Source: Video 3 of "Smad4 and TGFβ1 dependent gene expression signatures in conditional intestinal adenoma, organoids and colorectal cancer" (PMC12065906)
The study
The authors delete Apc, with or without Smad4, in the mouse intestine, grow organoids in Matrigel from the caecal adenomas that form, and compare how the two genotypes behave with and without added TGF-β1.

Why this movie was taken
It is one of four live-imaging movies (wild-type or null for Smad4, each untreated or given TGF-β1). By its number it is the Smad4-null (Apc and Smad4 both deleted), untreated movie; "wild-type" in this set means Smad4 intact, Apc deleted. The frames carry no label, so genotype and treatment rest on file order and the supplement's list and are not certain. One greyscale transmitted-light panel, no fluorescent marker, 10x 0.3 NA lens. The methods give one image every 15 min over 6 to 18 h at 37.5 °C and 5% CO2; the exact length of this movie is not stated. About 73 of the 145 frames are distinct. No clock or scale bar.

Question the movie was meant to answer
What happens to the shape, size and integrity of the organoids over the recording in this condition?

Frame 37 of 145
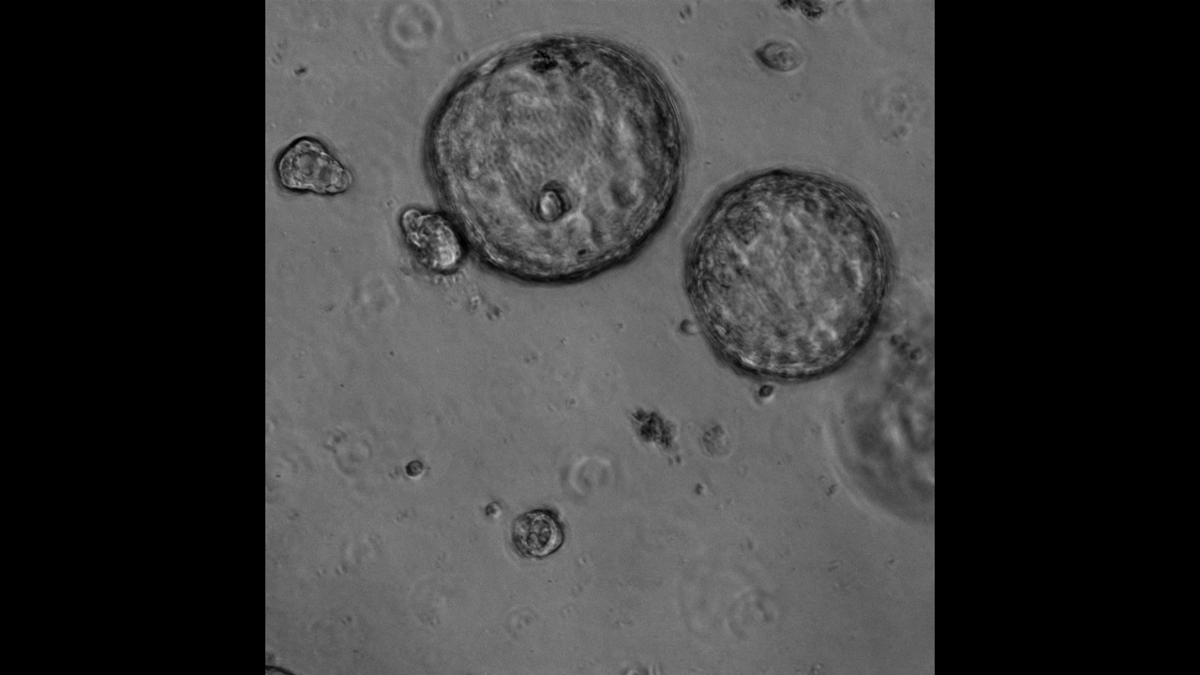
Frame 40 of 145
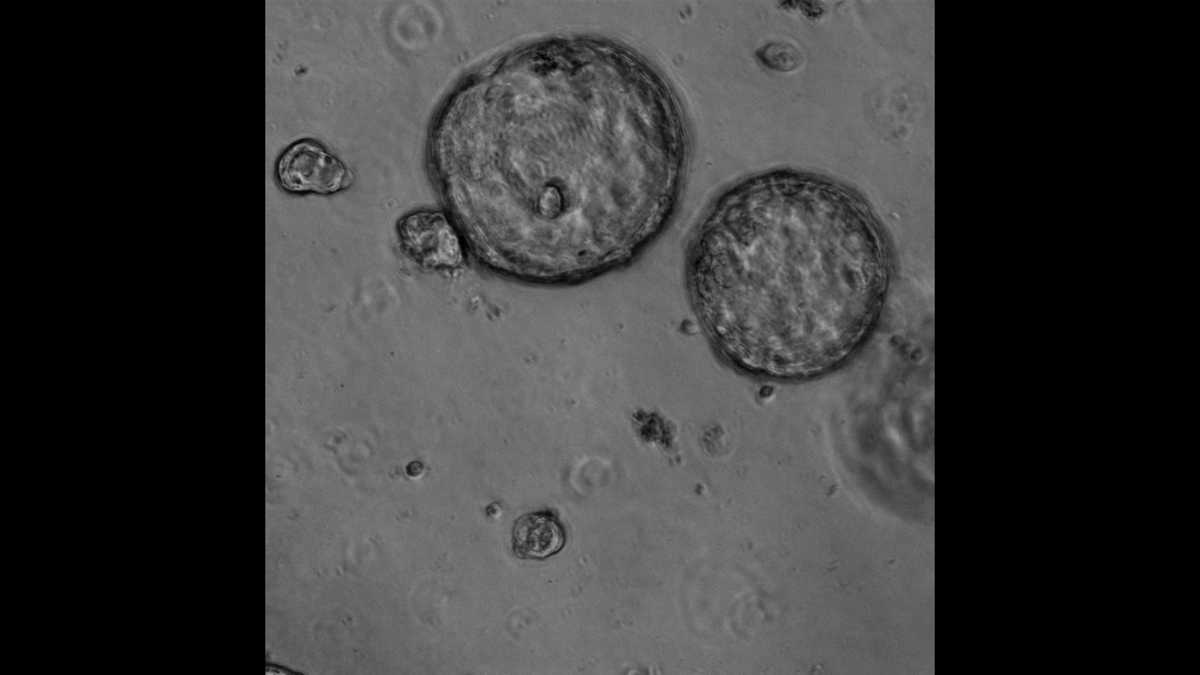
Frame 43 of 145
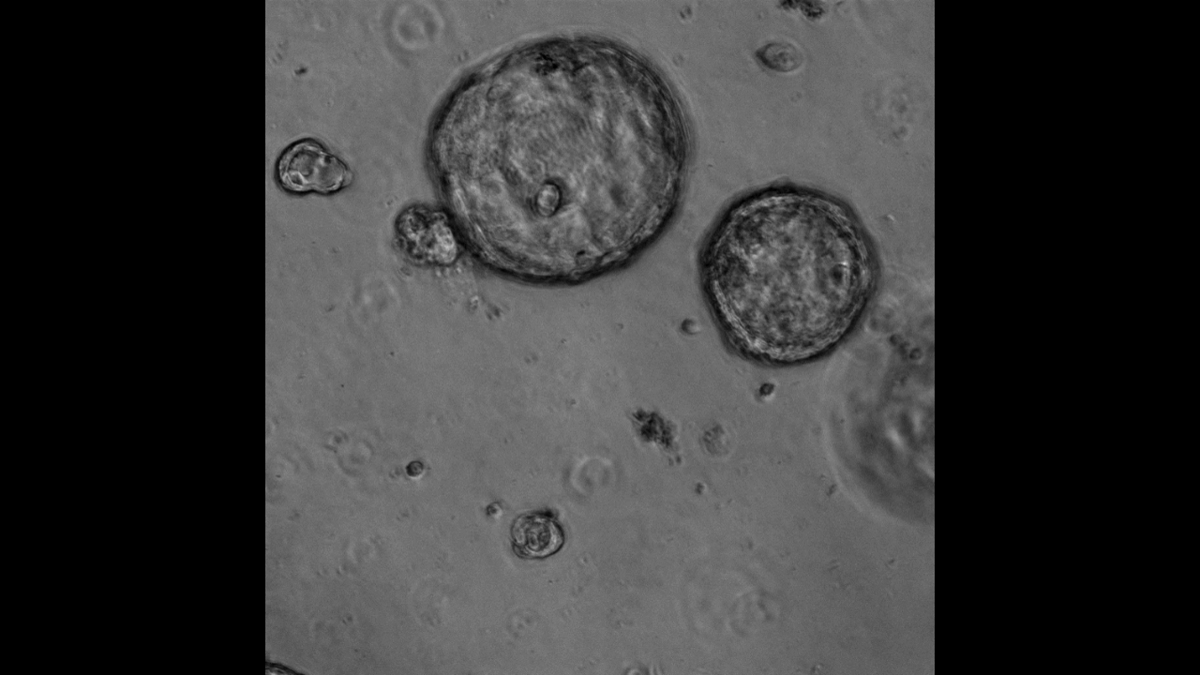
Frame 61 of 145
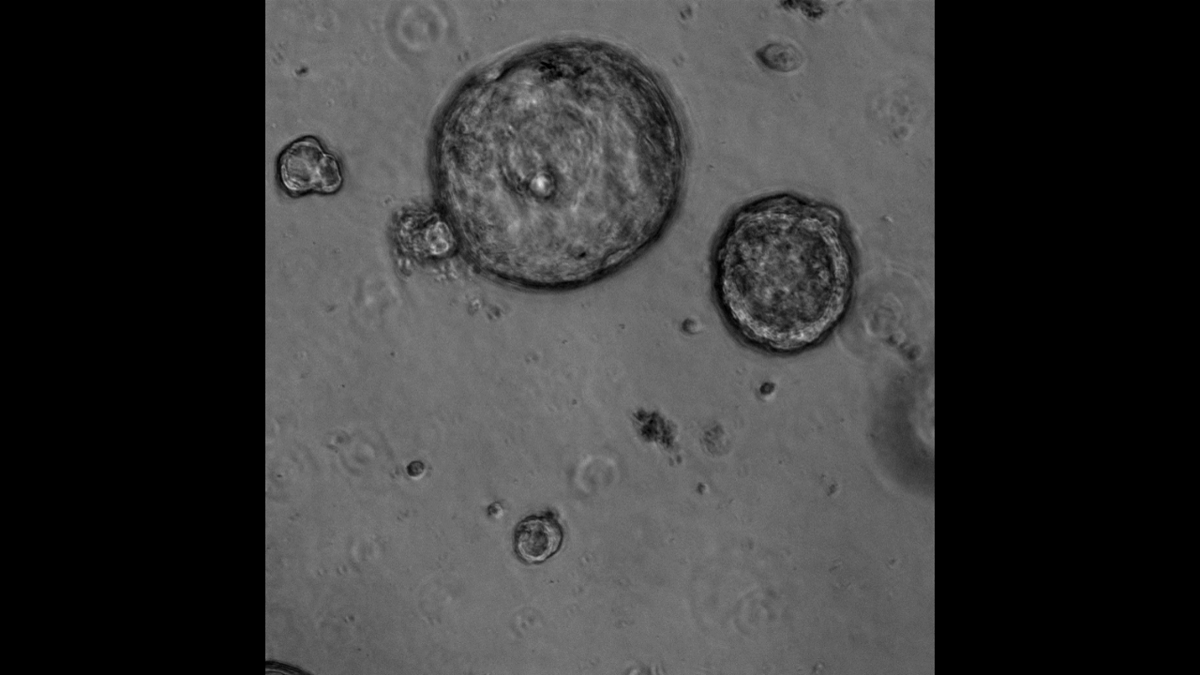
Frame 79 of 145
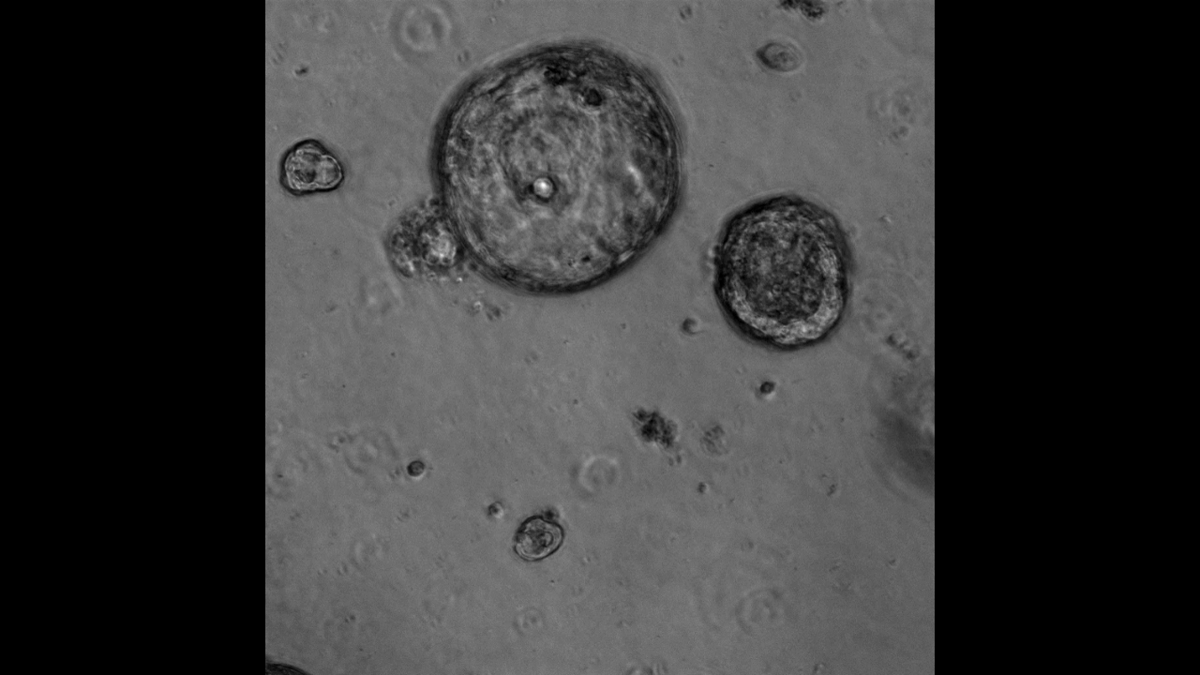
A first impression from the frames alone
Collapsing cysts seem to pull away from the matrix without dragging it, perhaps leaving a void around them. Seen: when the second cyst shrinks in frames 42-43 and again near frame 50, its wall retreats clearly. The two beads that sat close to it stay almost where they were. A row of dark beads likewise stays put when the out-of-focus cyst draws back. By contrast, at frame 82 the granular organoid moves inward with the larger cyst's wall, so coupling differs locally. Inference: the base may peel off the matrix and the leaked lumen fluid may fill the gap. The round bodies later crowding the second cyst's outer surface appear to lie within its old footprint, so this gap, rather than an active reversal of extrusion polarity, might be why material collects on the basal side. Loss of basal anchorage is known to promote epithelial death (anoikis), which could link collapse to later breakdown. Caveat: the beads may lie in another plane.

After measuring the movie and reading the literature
Collapsing cysts do tug their surrounding gel weakly
When these hollow tumour organoids suddenly deflate, particles in the nearby gel can be pulled inward, but most move only about a tenth or less of the distance the cyst wall moves, so the gel is not left undisturbed, and whether a fluid gap opens around the cyst cannot be settled from these images.

Do these collapsing tumour cysts leave their gel behind? The first reader saw beads beside the second cyst stay almost still while its wall retreated, and suggested that the base peels off and leaves a void. By eye that is fair, but the beads are pulled in by a little.

Two limits come first. The file has no depth information or labelled matrix, so attachment itself cannot be tested. And among separate gel features chosen automatically a little further from the second cyst, only 1 of 6 moves inward at its collapse.

Close to that cyst, at frames 40 to 43, the wall drops about 17 px. All four tracked objects beside it (flank bead, lower bead, dark bead row, bright speck) shift toward its centre, by about 1.3, 2.1, 1.3 and 5.5 px, while control debris stays within about 0.2 px. Around the large cyst, at 80 to 82, 18 of 22 features move inward and none outward, against 4 of 24 and 4 of 26 in earlier intervals. In the companions, movie 2 gives 12 of 12; movies 1 and 4 are not separable from their null intervals by count.

How tight is the link? The lower bead follows its wall at 0.127, 0.129 and 0.128 in the first drop, second drop and slow creep; the flank bead at 0.096, 0.089 and 0.093. A single peeling event should have ended that. Growth is a control, because an expanding wall must push the gel: the bead row and speck have similar ratios then and in collapse (0.10 and 0.10; 0.27 and 0.34), but the lower bead's halves, from 0.28. A small ratio is therefore not in itself evidence of detachment; plane offset, softened gel or anchorage could lower it.

Some evidence favours partial release. Ratios around the large cyst (0.02 to 0.10) fall well below the 0.31 to 0.74 of an attached elastic medium, and by frame 88, with the wall still in, 16 of 29 features have moved back outward and 6 inward. Fluid filling or viscoelastic recovery would both do this. The second cyst and movie 2 do not rebound.

The late bodies lie inside the old outlines, but small bodies on a wall that retreated about 30 px must do so. The anoikis link is untested.

The paper mentions organoid retraction; I found no gel measurement in text, Fig. 2 or supplement passages. Bead tracking around organoids with incomplete recoil is established in collagen. I judge this a new case of a known kind: weak coupling at these two cysts, void unproven.

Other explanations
1. Full detachment with a void all round (first reader): about 12%. For: wall travel of about 30 px against 4 px for B2; 1 of 6 outer features at cyst 2 moving; smooth vacated ring; late bodies inside the footprint. Against: 4 of 4 close objects move in, continued following during creep, no visible gap edge. Suction through a sealed fluid gap could still drag gel.
2. Partial peel with suction then refilling: about 30%, overlapping with the best explanation. For: cyst 1 rebound (16 of 29), low ratios, movie 4 rebound. Against: cyst 2 (2 outward, 1 inward of 11 at 43->46; named beads do not return) and movie 2 (further inward). Viscoelastic gel would rebound too.
3. Beads in another plane explain all of the small motion: about 30% as sole cause. For: no z data; growth ratios also low. Against: features 40-100 px outside cyst 1, where plane matters less, remain well under the elastic value.
4. Drift, focus or tracking artefact: under 5% for cyst 1 and the named beads (null intervals, far controls); not excluded for movies 1 and 4.
5. Footprint confines the shed bodies: cannot tell. A wall that retreated about 30 px holds 10-15 px bodies inside the old outline by geometry. Against confinement in general: in movie 2 shed mass reaches x=268 (mask limit) from 308 before (drift match poor).
6. Loss of anchorage causing death: untested; cyst 1 keeps a firm dark wall after collapse.

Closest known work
PMC9445099 (opened by keyword): pancreatic cancer organoids in collagen with beads tracked around them; killing them with detergent tests elastic against plastic deformation, and cages remain. Same: beads report coupling and incomplete gel recoil on loss of force. Left as new: spontaneous lumen collapse of intestinal adenoma cysts in Matrigel, with small inward pull and, at one cyst, partial rebound. PMC8115695 (abstract only): plastic collagen response to mammary branches. PMC2645686 (abstract only): beads in agarose give strain around growing spheroids. PMC10719052 (abstract only): bead-displacement method. No closer abstract was found in 9 searches.

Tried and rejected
Texture segmentation fused cyst 2 with cyst 1 (R ~200 px), so the a check figures for main 37->40 and 40->43 were discarded. A check percent-coupling for other movies depends on halos, merged neighbours and centroid shifts (movie 4: 44,-40 px) and is not used. Movie 2 gave no far field; rerun with a near reference. Overlapping patches in checks overstate sample size; a check counts separate features and weakened the claim for movies 1 and 4 and for the outer gel of cyst 2. Wall search at B1 and B2 in a check caught the bead; redone beside it in a check. tT, s1, late tR and late L1 tracks lost correlation or jumped and were not used at those times. Debris outside-outline fractions for movie 2 dropped: drift match about 0.4.

